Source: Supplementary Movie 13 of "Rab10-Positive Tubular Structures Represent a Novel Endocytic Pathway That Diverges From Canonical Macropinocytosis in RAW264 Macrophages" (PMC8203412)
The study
The authors film live RAW264 mouse macrophages and follow the small GTPase Rab10 during macropinocytosis. They use photoactivatable Rac1 (PA-Rac1), switched on by blue light and off in its absence, to drive ruffling and the formation of macropinocytic cups, which they call premacropinosomes while still unclosed.

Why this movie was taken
It is one of a set comparing mCherry-Rab10 with markers of known compartments. Two sequences play one after the other, labelled (A) and (B), each with three panels: green, red, merge. Red is mCherry-Rab10 in both. In (A) green is EGFP-SNX1 (sorting nexin 1, a BAR-domain protein used as a recycling-endosome marker). In (B) green is a Golgi marker, EGFP-Rab35-4E. Most marker experiments used repeated PA-Rac1 ON-OFF cycles; the caption does not restate this here. Playback is ×80 speed; no clock is visible in the frames supplied and the frame interval is not given. Scale bar 10 µm. Frames between the sequences or at the end may be faded.

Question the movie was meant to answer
Where is Rab10 over time relative to SNX1 (A) and to the Golgi marker (B), and do the signals overlap?

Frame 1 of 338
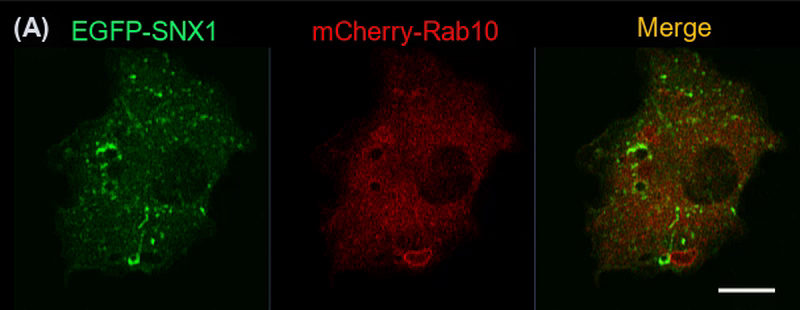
This RAW264 macrophage drinks fluid by raising actin ruffles into cups that close into macropinosomes, with photoactivated Rac1 probably supplying the drive here. Rab10, like other Rab GTPases, cycles between a cytosolic GDP-bound pool and a membrane-bound, usually GTP-loaded pool, so a Rab10-lined membrane marks local recruitment. SNX1 binds endosomal phosphoinositides and curved membrane through its PX and BAR domains; in other cells it reaches macropinosomes within about five minutes of their formation (PMC2966440). The experiment asks whether Rab10 works on SNX1 membranes or on a separate compartment.

At this moment the two proteins mostly occupy different membranes. Much of Rab10 is diffuse in the cytoplasm and low in the nucleus, but it outlines one irregular compartment about 5 µm long near the cell margin, probably a premacropinosome or a newly formed macropinosome; a still frame cannot show whether it is closed. SNX1 sits on scattered puncta, on a thin tubule, and in patches around two rounded vacuoles whose interiors exclude Rab10 and whose rims show no clear Rab10 enrichment, as expected of older macropinosomes. A bright SNX1 structure abuts the Rab10 compartment without lining it, which could be contact or mere proximity. A fainter, ring-like Rab10 patch lies beside the upper vacuole, on the side away from the nucleus, and is probably a second compartment starting to gain Rab10.

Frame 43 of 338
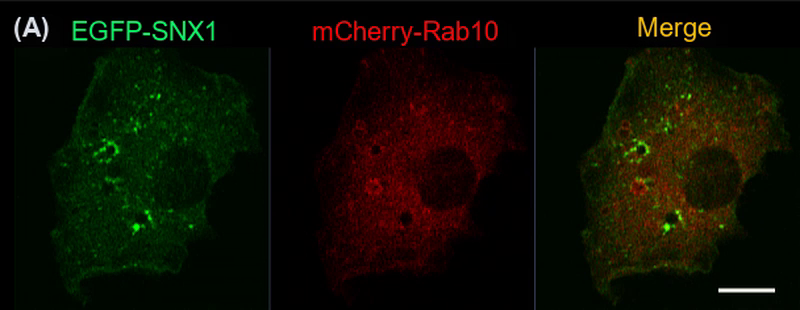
Rab10 goes through rapid recruitment and loss on large vacuoles, while SNX1 stays with a longer-lived set. Rab10 outlines several compartments early on. The one near the margin rounds up, and a larger one, about 4 µm across, swells beside the upper SNX1 vacuole; both then shrink and dim. Deeper in the cell, cavities that exclude both proteins appear beside the middle SNX1 vacuole and only afterwards gain Rab10 rings, so Rab10 arrives there after the cavity has formed. By now one clear ring and a few faint ones remain. Short Rab10 tubules appear midway beside small rings, so membrane may be leaving through them; resealing with the plasma membrane, loss of Rab10 or drift out of focus could also contribute.

The fading Rab10 vacuoles gain no SNX1 coat in this interval. SNX1 patches touch the clear Rab10 ring from neighbouring endosomes but do not line it, so these vacuoles do not yet visibly mature into SNX1 endosomes. The upper SNX1 vacuole persists without a Rab10 rim, and a lower one enlarges while SNX1 gathers in patches and tubules around it.

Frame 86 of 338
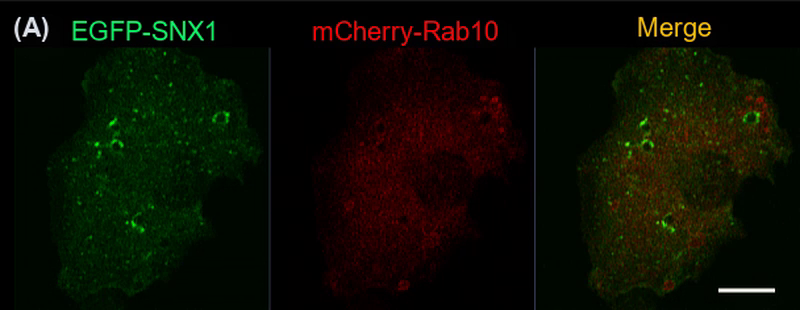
Rab10 membranes now take two different courses. Above the nucleus, Rab10 builds a dense, lobed patch that brightens, then gives way to straight tubules several micrometres long that are soon gone. SNX1 puncta lie nearby but do not coat the tubules. The mid-cell ring likewise shrinks and loses Rab10 with only SNX1 patches against it. These look like Rab10 compartments collapsing or exporting membrane without an SNX1 stage, perhaps along microtubules and back to the surface; neither track nor destination is visible.

Two other vacuoles pass from Rab10 to SNX1. At the margin beside the upper SNX1 vacuole, a Rab10-ringed cavity loses Rab10 while the cavity itself remains, and SNX1 then builds a rim on it: Rab10 falls from about 1.8 to 0.7 times the nearby cytosol and SNX1 rises from about 0.8 to 1.7. Near the opposite margin, Rab10 first borders a new vacuole, probably a closing macropinosome. SNX1 then gathers around it, and finally the vacuole carries an SNX1 rim while Rab10 sits on small rings beside it. In both, SNX1 rises mainly after Rab10 has fallen, which suggests that Rab10 leaves as endosomal identity is acquired.

New Rab10 rings also appear near the lower margin. The lower SNX1 vacuole seems to shrink, but the nucleus fades too, so focus may have shifted.

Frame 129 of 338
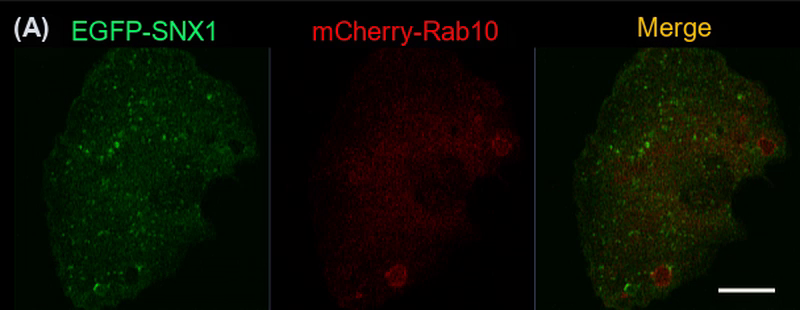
The macrophage keeps turning over Rab10 compartments while its older SNX1 vacuoles resolve into smaller endosomes. Beside the SNX1 vacuole near the cell margin, Rab10 quickly coats a new lobed compartment, with small rings on top and a short tubule nearby. It then dims slowly and is almost gone, without gaining an SNX1 rim, which again fits Rab10 loss without an SNX1 stage.

Meanwhile the margin bulges outward, probably a ruffle forming a cup, and Rab10 appears only after this bulge holds a rounded cavity. A dark cavity beside the lower SNX1 vacuole likewise gains Rab10 only after it is visible, then loses it. A second compartment near the lower margin brightens and rounds up. The bulge cavity and this second compartment now appear as voids in cytosolic SNX1 yet carry Rab10, so Rab10 probably lies on their folded or obliquely cut membranes. SNX1 puncta touch parts of the second compartment's rim without lining it, while SNX1 lines a neighbouring vacuole.

The upper SNX1 vacuole condenses into a bright elongated structure, then gives way to puncta, consistent with tubulation and fission. Some loss may be focal drift, since cytosolic Rab10 and nuclear contrast fade at the end.

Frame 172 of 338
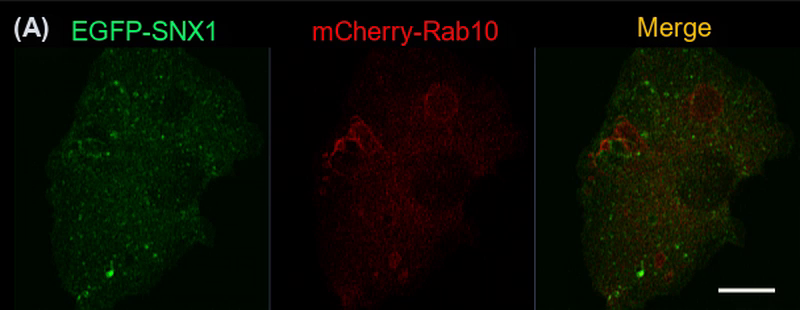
The macrophage starts another burst of Rab10 recruitment, on the largest membranes so far, as the earlier compartments lose theirs. Near the bulging margin, Rab10 fades early. The lower compartment keeps a clear Rab10 ring longer, with a thin Rab10 tubule briefly beside it, then dims and shrinks to a small remnant. Neither gains an SNX1 rim, although SNX1 endosomes sit close to the lower one, again favouring Rab10 loss without an SNX1 stage.

Small Rab10 rings come and go before rounded voids appear in cytosolic SNX1 near the opposite margin, probably cups or new macropinosomes. Rab10 is faint there at first, then rapidly outlines folded, angular membranes, while a round compartment about 6 µm across above the nucleus also gains Rab10 after its void is visible. Cytosolic Rab10 does not rise meanwhile, so the brightening probably reflects local recruitment, though focus may contribute.

An arch of membrane over the vacuole beneath the folded region carries Rab10 and SNX1 along the same line for several frames, and by the end they begin to separate, with SNX1 on the vacuole side. This is the clearest overlap of the two proteins so far. It could be a brief handover on one vacuole, or a ruffle fold seen edge-on that also gathers SNX1, as the cell's outer ruffles do.

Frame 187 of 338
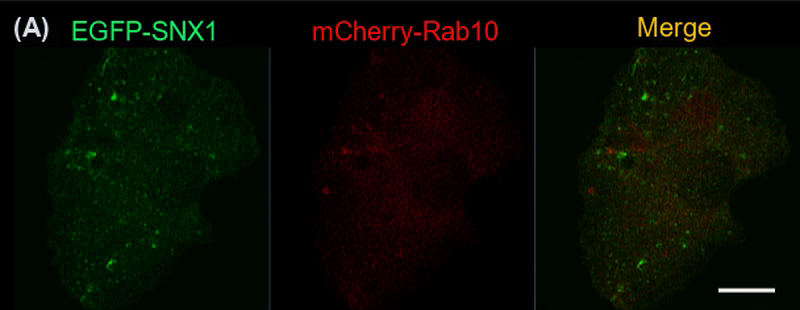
The macrophage is now dismantling this latest Rab10 burst while SNX1 reorganizes the vacuole beside it. Rab10 leaves the arch over this vacuole first, falling from almost three times the nearby cytosol to below it. SNX1, which shared the arch, stays and draws into a cluster and a straight tubule a few micrometres long. The tubule soon gives way to puncta, leaving a smaller round vacuole with SNX1 patches at its edge. This fits SNX1-assisted tubulation and membrane retrieval, and favours a brief Rab10-to-SNX1 handover on this vacuole, although abutting vacuoles remain possible.

The adjoining folded Rab10 membrane and the round compartment above the nucleus instead dim without acquiring an SNX1 rim. The round one loses its sharp outline and becomes a diffuse disc, so it may have been cut near its surface as it shrank or moved out of focus. A small Rab10 ring near the margin outlasts both, and a thin Rab10 tubule appears only briefly nearby. Rab10 loss is thus staggered between compartments, though the overall late fall in signal exaggerates it.

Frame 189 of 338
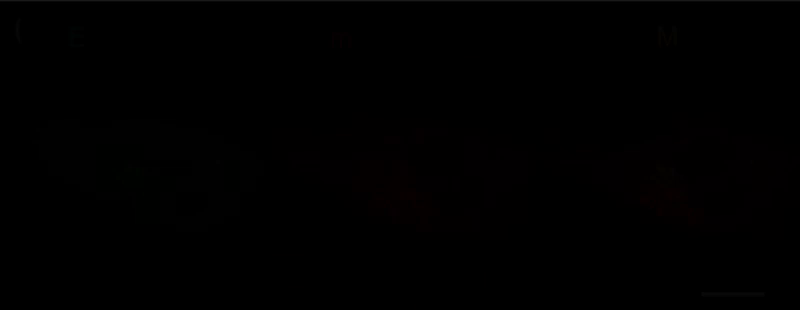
The first macrophage does nothing new before its sequence ends: the remaining small Rab10 ring near the margin and the SNX1 patches beside the small vacuole stay put. The abrupt loss of signal is an edit, not Rab10 or SNX1 leaving membranes.

A different, elongated macrophage is now fading in, presumably the start of sequence (B), so the question shifts from endosomes to the Golgi. The Golgi marker is concentrated in a compact spot deep in the cell, as expected of juxtanuclear stacks. Rab10 forms a broader patch that reaches this spot and seems to extend beyond it, overlapping in only a small area. In other cell types, Rab10 has been found on Golgi and post-Golgi carriers, so a Golgi-associated pool is plausible here, but neighbouring recycling membranes could look the same. At this brightness, with coarse compression, neither true overlap nor the identity of the dark voids can be judged.

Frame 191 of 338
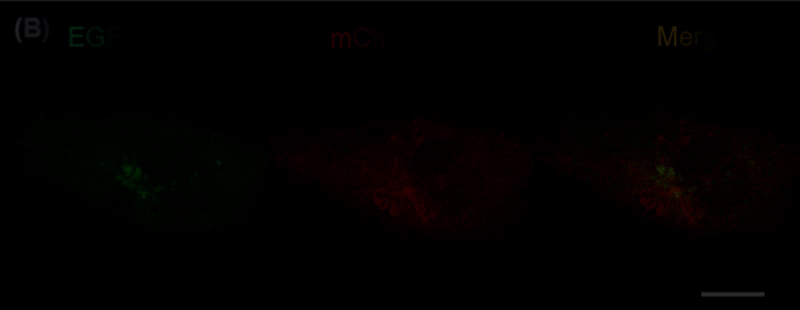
The second macrophage carries Rab10 on a cluster of small vacuoles beside the Golgi, more than on the Golgi itself. The rise in both signals is the fade-in, so it does not report recruitment. The Golgi marker now resolves into a compact group of short pieces next to the probable nucleus, with scattered puncta beyond, as expected of a juxtanuclear Golgi plus carriers or a little marker elsewhere.

The broad Rab10 patch of my last note separates into small rings and a dense band between the Golgi and the nearby cell margin. Some rings seem to match small voids in the cytosolic marker, so they are probably fluid-filled compartments, perhaps premacropinosomes or young macropinosomes. The signals overlap where this band meets the Golgi, and most ring membranes lack the marker. A small Golgi pool of Rab10 or closely packed membranes could both explain that overlap. The rounded void low in both proteins is probably part of the nucleus, with cytoplasm carrying a few Golgi pieces lying across the rest of it.

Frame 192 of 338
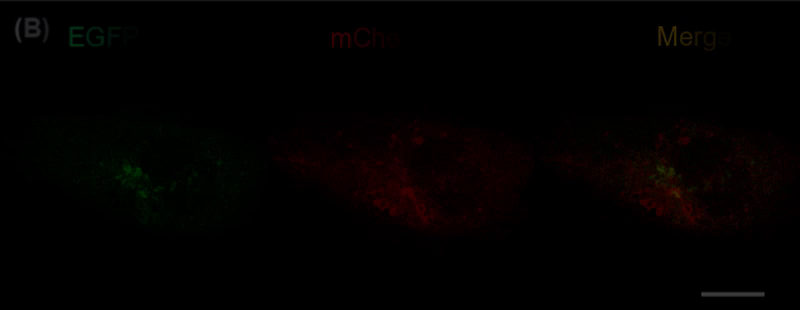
The macrophage shows no clear new trafficking event in this single-frame step. Both proteins brighten together as the sequence fades in, so the rise does not report Rab10 recruitment.

The clearer view supports Rab10 and the Golgi marker lying mainly on neighbouring membranes. The Golgi marker marks a short, broken ribbon beside the probable nucleus, while Rab10 is strongest in the dense band and small rings between that ribbon and the nearby cell margin. They overlap only where the band meets the ribbon, which still fits either a small Golgi pool of Rab10 or membranes packed too closely to resolve.

Rab10 also sits on small spots and ring-like structures near the opposite margin and beside the nuclear area, with no matching concentration of Golgi marker. These could be small vacuoles or vesicles, so not all membrane-bound Rab10 is gathered at the Golgi. Their movement and fate cannot be judged yet.

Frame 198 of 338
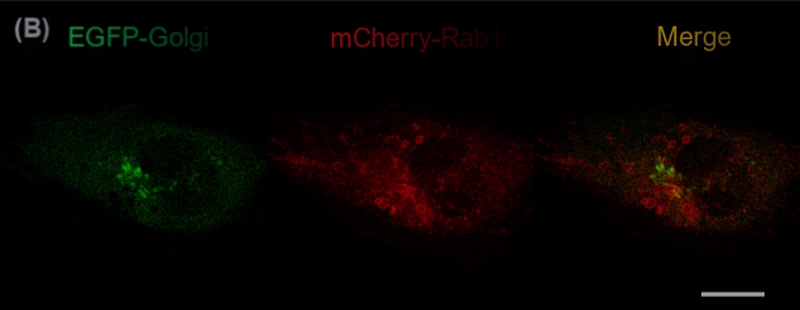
The macrophage holds Rab10 on a set of small vacuoles that persist and jostle slightly, with no clear formation, fusion or loss. Both proteins still brighten with the fade-in, so this is not recruitment. Rab10 now clearly outlines rings about 1–2 µm across, clustered between the Golgi and the near margin, with a few more at the opposite edge of the nuclear area. Some match voids in the cytosolic Golgi marker, supporting fluid-filled compartments, probably small macropinosomes or related endosomes. None is as large as the Rab10 vacuoles of the first cell, so no large cup or vacuole is evident here yet.

The Golgi ribbon stays compact and does not line these rings. Rab10's dense patch meets it mainly at its lower end, so a small Golgi pool or crowded neighbouring membranes both remain possible. The large void excludes both proteins above and below but carries a strip of signal with Golgi pieces across its middle, so it is probably the nucleus with a little overlying cytoplasm in the optical section.

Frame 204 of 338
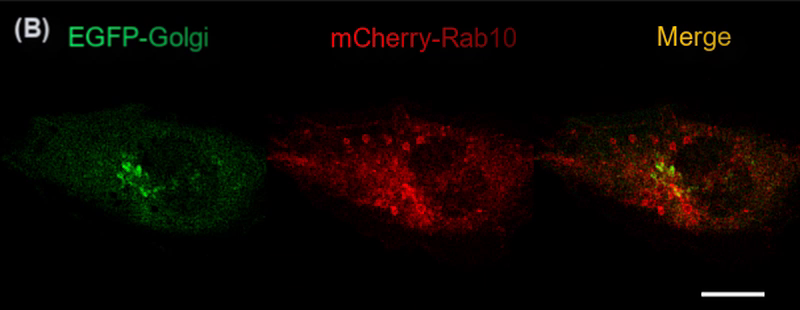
The macrophage probably begins a small ruffle at the margin beyond the nuclear area, while Rab10 stays on its existing small vacuoles. A low bulge there becomes more distinct and carries diffuse Rab10 and faint cytosolic Golgi marker, but no Rab10-lined cavity. If PA-Rac1 is on, this could be the start of actin-driven protrusion. The continuing fade-in also makes thin edges easier to see, so its growth is uncertain.

About five Rab10 rings now line up beneath this margin. Several were already faintly present, so they are mostly persisting vacuoles that have become easier to see rather than a new wave of recruitment. Between the Golgi and the opposite margin, the rings shift slightly, and one beside the dense Rab10 patch becomes clearer.

The Golgi ribbon keeps its place and shape and lines none of these rings. It still meets Rab10 only at its lower end, which again favours neighbouring compartments with limited overlap.

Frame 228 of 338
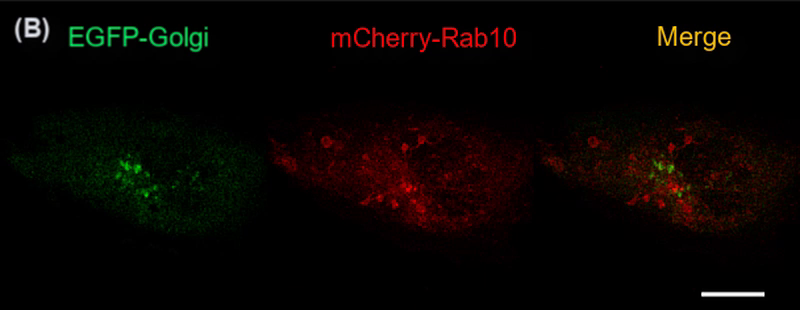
The macrophage now turns over its small Rab10 vacuoles and puts Rab10 on a new one. Of the rings lined up beneath the margin, those farther from the nucleus disappear or shrink to spots, while the two at the nuclear edge persist and carry thin Rab10 tubules. The rings below the Golgi also become more angular, with short extensions. This fits tubular export of membrane from shrinking vacuoles, though tubules passing close by would look similar.

Toward the tapered end, a larger Rab10 ring appears faintly, sharpens, then looks smaller, probably a new premacropinosome or macropinosome recruiting Rab10. Rab10 also gathers in a lobed patch at the tip. The margin bulge I read as a possible ruffle forms no cup.

The Golgi ribbon holds its place and marks neither the new ring nor the tubules, so Rab10 appears there without detectable Golgi marker. Both proteins dim together at the end, so that fall is not specific Rab10 release.

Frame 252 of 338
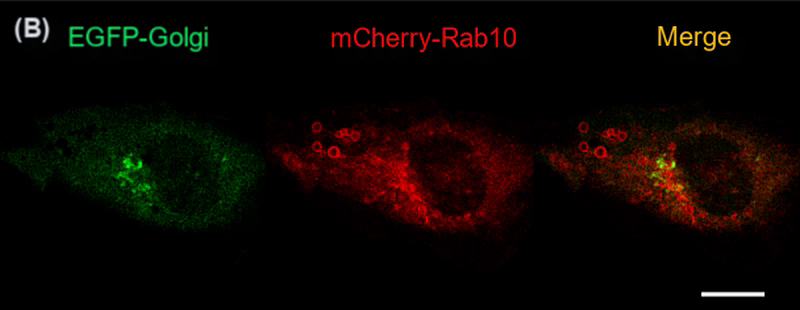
The macrophage starts a fresh wave of Rab10 recruitment toward its tapered end. The ring I described there persists and sharpens, a second appears beside it, and after a brief elongated Rab10 structure nearby, several more follow, until about six rings 1–2 µm across are present. Several match voids in the cytosolic Golgi marker, so they are probably small premacropinosomes or young macropinosomes. Three now touch, which could be clustering or the start of fusion.

Meanwhile the rings below the Golgi shrink and fade. A thin Rab10 tubule joins one toward the dense juxtanuclear patch, and others run from this patch toward the tapered end, consistent with membrane export, though their direction of transport is not visible.

The Golgi ribbon stays compact and lines none of the new rings. It overlaps more with the juxtanuclear Rab10 haze, but a focal shift probably contributes, because the nucleus is now outlined as one complete oval.

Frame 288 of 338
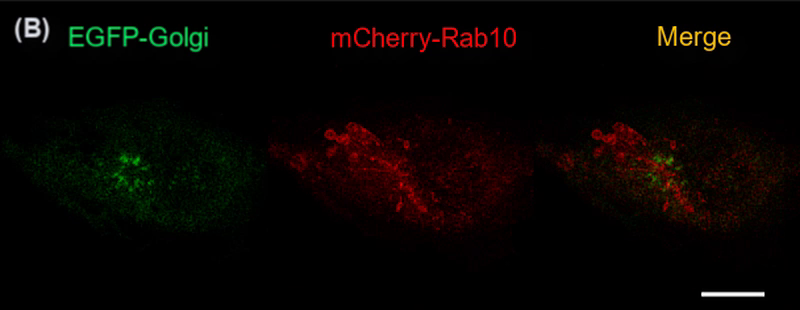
The macrophage gathers its new Rab10 vacuoles into a tight cluster and then links the cluster to the juxtanuclear area by tubules. More rings join beneath the margin, some becoming larger and angular, perhaps through fusion or tight packing. One ring in the cluster stretches into a teardrop as a straight Rab10 tubule joins it to the Golgi region. Soon after, a second vacuole puts out a tail from its rim that lengthens step by step until it reaches the juxtanuclear area, about 4 µm away. This tubule therefore grows inward from the vacuole. The first appears too quickly for its direction to be read, and some thin tubules were already there. In the companion tubulin movie of this study, Rab10 tubules run along microtubules, so tracks converging near the Golgi probably guide these too. By the end the rings blur and the longest tubules are fading, while small rings with thin tails sit beside the nucleus.

The Golgi ribbon persists as short pieces without lining rings or tubules. As cytosolic Rab10 haze falls, the dense patch resolves largely into tubules beside and between these pieces, and its overlap with the marker drops, weakening the case for a large Golgi pool. Nuclear contrast disappears and both proteins dim, so focus probably shifted, exposing tubules and exaggerating Rab10 loss.

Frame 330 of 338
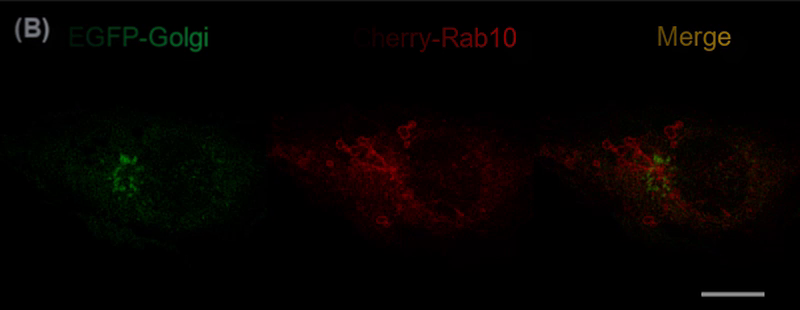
The macrophage converts much of its Rab10 vacuole cluster into tubules while Rab10 marks a new group of vacuoles. The crowded rings thin out as one thick, straight Rab10 tubule or bundle, several micrometres long, strengthens between the cluster and the Golgi area. It then weakens, leaving a few rings and finer tubules that converge on a spot bordered by the Golgi pieces, where the microtubule-organizing centre would be expected. This fits vacuole membrane being drawn out along microtubules, probably by motors, although tracks are unlabelled here and the direction of transport cannot be read in this interval. Tubules remain when the nucleus becomes distinct again, so the focal shift I suggested does not fully explain them.

Above the nucleus, a faint Rab10 patch becomes a sharp ring joined by smaller ones, and another ring appears near the opposite margin. These are probably new premacropinosomes or macropinosomes, though refocusing may sharpen them.

The Golgi ribbon keeps its compact form and marks neither rings nor most tubules; overlap stays confined to where tubules meet it, favouring close neighbours over a shared compartment. The final dimming is the fade-out.

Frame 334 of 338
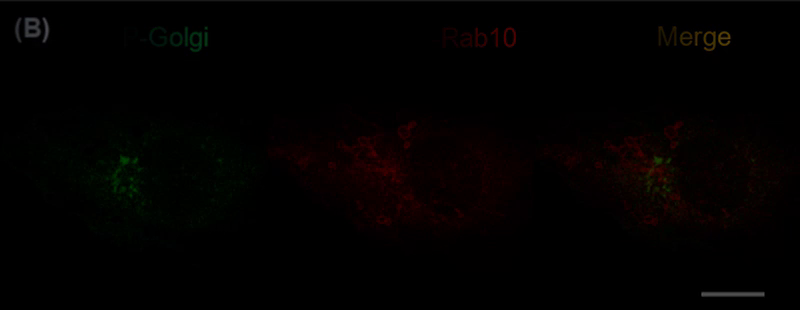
The macrophage starts no visible new trafficking event before its sequence ends. Rab10 and the Golgi marker dim together with the fade-out, so this reports neither Rab10 release nor vacuole collapse.

Rab10 stays on the newest vacuole above the nucleus and on the two smaller compartments touching it, with little change in size or position, so these have not visibly fused, shrunk or tubulated. Toward the tapered end, the remaining rings and the tubules converging beside the Golgi also keep their arrangement until they become too faint to follow, so the fate of either group is unknown.

The Golgi marker holds its compact cluster and lines none of the Rab10 rings. Over sequence (B), Rab10 therefore comes and goes on small vacuoles and tubules while the Golgi stays in place. This favours neighbouring compartments, although a small Rab10 pool on the Golgi where the tubules meet it cannot be excluded.

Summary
The macrophage takes up fluid by closing actin-driven cups into macropinosomes. Rab10 is recruited from the cytosol to some of these membranes for a limited time. In sequence (A), ending near frame 189, Rab10 outlines a compartment near the cell margin at frame 1, and this first group has largely lost Rab10 by frame 43. Further rings, patches and short-lived tubules come and go in repeated waves, and the largest Rab10 membranes appear near frame 172 and are fading by 187. SNX1 stays on puncta, tubules and older vacuoles, and reaches a few vacuoles as Rab10 leaves. In sequence (B), Rab10 sits on small vacuoles beside a compact, persistent Golgi. New rings form toward the tapered end before frame 228, cluster by 288, and partly give way to tubules converging among the Golgi pieces by 330, while another group appears above the nucleus. Cup closure and Rac1 switching are not visible. Without a frame interval or clock, only frame numbers can be given; focal drift, bleaching and fades alter brightness.

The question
The movie answers this partly. Rab10 and SNX1 lie mostly on separate membranes: their fine-scale correlation is only about 0.14–0.35, against 0.6–0.75 for Rab10 and Rab8a in a companion movie of the study. Most Rab10 vacuoles fade without gaining an SNX1 rim. Three exceptions, at frames 39–58, 61–86 and 166–187, lose Rab10 and keep or gain SNX1, and in the last both proteins share one arch of membrane at frames 166–170. A brief handover is likely for the first two, whose cavity can be followed, and possible for the third, where touching vacuoles could look the same. Rab10 and the Golgi marker are also largely separate. The Golgi lines none of the Rab10 rings, and overlap is confined to where juxtanuclear Rab10 crowds against it. That overlap is modest early (correlation mostly 0.2–0.3 near the Golgi) and falls to about 0.1 or less from frame 280 as the Rab10 patch resolves into tubules. A small Golgi pool cannot be excluded at this resolution, with one cell per marker.

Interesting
1. Rab10 vacuoles may have two fates. Most fade, some with tubules nearby, without SNX1, but about three seem to pass to SNX1. This could separate unclosed cups that return membrane from sealed macropinosomes; the authors' Rab5a movie likewise describes Rab10 compartments vanishing without Rab5a. Confidence is moderate for the difference and low for the cause. Fluid dextran followed by washout or quenching would test closure in Rab10/SNX1 cells.

2. Rab10 tubules converge among the Golgi pieces without carrying the Golgi marker (frames 252–330), and at least one lengthens inward from a vacuole rim (frames 268–276). Vacuole membrane may be drawn along microtubules toward the organizing centre; companion tubulin recordings show Rab10 tubules on microtubules. Confidence is high for the tubules, moderate for inward growth, low for what they carry or where it goes. Labelled microtubules in this setting, motor inhibition and photoactivatable Rab10 would test this.

3. Rab10 can appear after a cavity has formed (frames 11–20, 90–120 and 151–172), so recruitment may follow a membrane-lipid change rather than start the cup. Confidence is moderate for the order and low for the cause, because focus could hide early Rab10. Fast volumetric imaging with phosphoinositide probes, plus Rab10 depletion, would test the order and its need.

